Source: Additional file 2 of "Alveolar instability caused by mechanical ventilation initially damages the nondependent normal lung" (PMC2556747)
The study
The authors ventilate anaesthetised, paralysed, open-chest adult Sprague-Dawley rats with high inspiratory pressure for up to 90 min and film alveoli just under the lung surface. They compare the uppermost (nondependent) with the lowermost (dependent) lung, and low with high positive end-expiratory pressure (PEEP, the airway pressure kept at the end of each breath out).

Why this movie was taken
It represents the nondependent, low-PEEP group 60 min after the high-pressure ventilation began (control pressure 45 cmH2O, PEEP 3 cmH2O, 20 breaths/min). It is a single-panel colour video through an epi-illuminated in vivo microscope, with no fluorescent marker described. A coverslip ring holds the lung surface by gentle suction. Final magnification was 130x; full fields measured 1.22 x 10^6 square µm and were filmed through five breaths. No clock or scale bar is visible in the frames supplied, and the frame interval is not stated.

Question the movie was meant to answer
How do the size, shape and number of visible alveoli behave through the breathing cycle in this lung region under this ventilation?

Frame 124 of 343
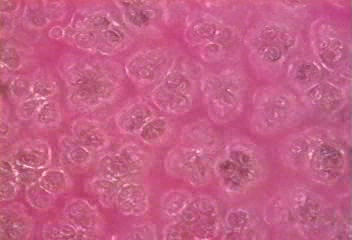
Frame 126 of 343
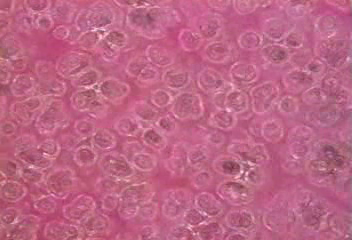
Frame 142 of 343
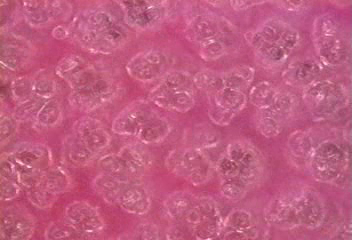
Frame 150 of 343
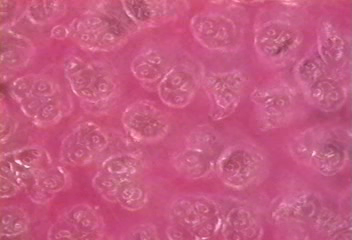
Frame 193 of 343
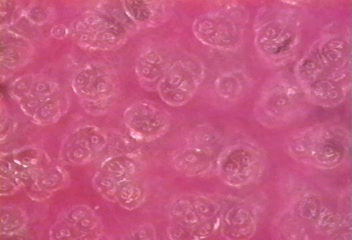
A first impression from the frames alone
The same units open through smooth, convex outlines but close through angular, inward-buckled ones. Seen: while opening, both units are smooth ovals with internal compartments (frames 124, 214, 304). While closing, at broadly similar extent, they have corners, straight or concave sides and jagged edges (frames 147-150, 235-239, 329). The difference recurs each breath, so unit shape depends on the direction of pressure change as well as on size. Established: lungs show pressure-volume hysteresis, and compressed surfactant films can reach very low tension and behave almost like solids. Inference: septa may buckle under a compressed, low-tension or stiff film on deflation but be pushed outward on inflation. If so, surfactant in these units would still work briefly, which complicates a simple story of surfactant failure. Tilt, or a focus difference between the two limbs, could contribute.

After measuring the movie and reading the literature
Some injured air sacs turn angular when closing
In one injured rat lung field, three groups of air sacs crumple into the same ragged, angular shapes on each of four breaths out; whether they really reopen by a different route is not settled, because opening is caught in only one blurry frame per breath.

The decisive test cannot be made from this movie. It needs outlines matched for area on both limbs, with pressure and depth. Opening takes about three frames and closing about fourteen, so only one opening frame per breath has a comparable extent, and compression blocks cover it.

The closing half is real. In four of four breaths the left cluster becomes a triangle with a tail and its right neighbour gains a beak and notch. The lower-right group forms a wedge in the three breaths viewed closely. Frames just before show that tail and beak are separate round alveoli. The pair turns round within about two frames in four of four breaths, but this coincides with a recurring change in encoding quality, so its abruptness is uncertain.

The claim of smooth opening is not established. At frames 214 and 304 the left cluster already has a lobe and corner. Automatic outlines show no deficit on closing for the left unit and only a difference within scatter for the right; boundary concavity does not separate the limbs. Hand traces favour the claim but are few, unblinded and not area-matched. Breath and encoder cycles are locked at 90 frames, so repeats share their artefacts.

An outline-free comparison gives mixed support. Late in closing, the pair matches itself across breaths at 0.97 but opening frames at no more than 0.85; lower-right gives 0.97 and 0.76. Two of three comparison regions nearly retrace there; the third does not. At faster phases those two also fail to retrace, though by less, and one lower-right opening phase matches closing as well as itself. Some mismatch is thus general or due to sparse sampling.

The likeliest cause is uneven emptying of outer alveoli during expiration. Folding, liquid movement and surfactant state are untested. Septal pleats form with and without surfactant protein B, so angular shapes do not show that surfactant works.

Other lung movies show no collapse in sampled frames and cannot test repetition. The source paper already proposes folding, from histology and end states; Figures 1-4 were read only as captions. A review describes corner crumpling leading to collapse, and older work on hysteresis morphology, cited in a check, was not opened. What remains new is modest: a visible angular closing stage at fixed sites in three groups in one field, with a possible but unproven difference on opening.

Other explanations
(1) Undersampling plus compression: the angular state occurs on opening for under 1 frame or is smoothed away, about 25%. For: one blocky opening frame per breath; corner already present at 214 and 304; lower-right phase 35 matches closing (0.79-0.87 vs 0.84); comparison regions also mismatch at fast phases. Against: at phase 57 the mismatch is 0.12-0.13 for the pair and 0.21-0.24 for lower-right but about 0.02-0.03 for 2 of 3 comparison regions, which however change less and are an easier test.
(2) Local tilt or depth change, about 10%. For: stated 70 um depth of field, two-dimensional view; hazy halo on the right unit and soft lower-right group. Against: crisp closing edges, equal field-wide sharpness. Not excluded.
(3) Septa buckling under a compressed, stiff or low-tension surfactant film (first reader), about 10%. For: would give direction dependence. Against: nothing here reports tension; septal pleats at low pressure occur with and without SP-B, so folding does not show working surfactant.
(4) Airway liquid shifting or forming menisci; can coexist with the best explanation. Intra-alveolar edema scored 3.5 of 4 in the nondependent low-PEEP group. Not separable.

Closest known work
Nearest overall: PMC2556747 (source, opened): folding proposed for these same alveoli. Left as new: only that the closing stage is visibly angular at fixed sites in 3 named groups, with a possible, unproven difference on opening.
Nearest review: PMC10070844 (opened, passages): crumpling at alveolar corners, with positive feedback, could lead to collapse; close to this shape, but not a two-limb live comparison.
PMC6267411 (opened, passages): four deflation mechanisms including derecruitment, shape change and folding; cites Gil and Weibel 1972 on morphology of pressure-volume hysteresis in rat lungs, which I did not open and which may anticipate direction dependence.
PMC2206429 (opened, passages): same group and model; alveoli pop open and quickly collapse; no shape comparison found.
PMC6747270 (opened, passages): pleats at 2 cmH2O with and without SP-B; fixed mouse lungs.
PMC3061808 (opened): area only, dynamic versus static.
PMC7105828, PMC4480795 (opened, passages): no limb-dependent outline found.

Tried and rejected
Otsu redness thresholding (lost the left tail, followed halos). Radial auto-tracing (missed tail, inner-ring jumps; no left-unit deficit). Gap-edge concavity (noisy, did not separate limbs). Hand traces unblinded and not area-matched, illustrative only. Breath averaging cannot remove coding artefacts because breath and encoder cycles are locked. My earlier wording that neighbours retrace was too broad: it holds only for 2 of 3 comparison regions late in closing. Six literature searches match titles and abstracts only, so finding no precedent is weak evidence.

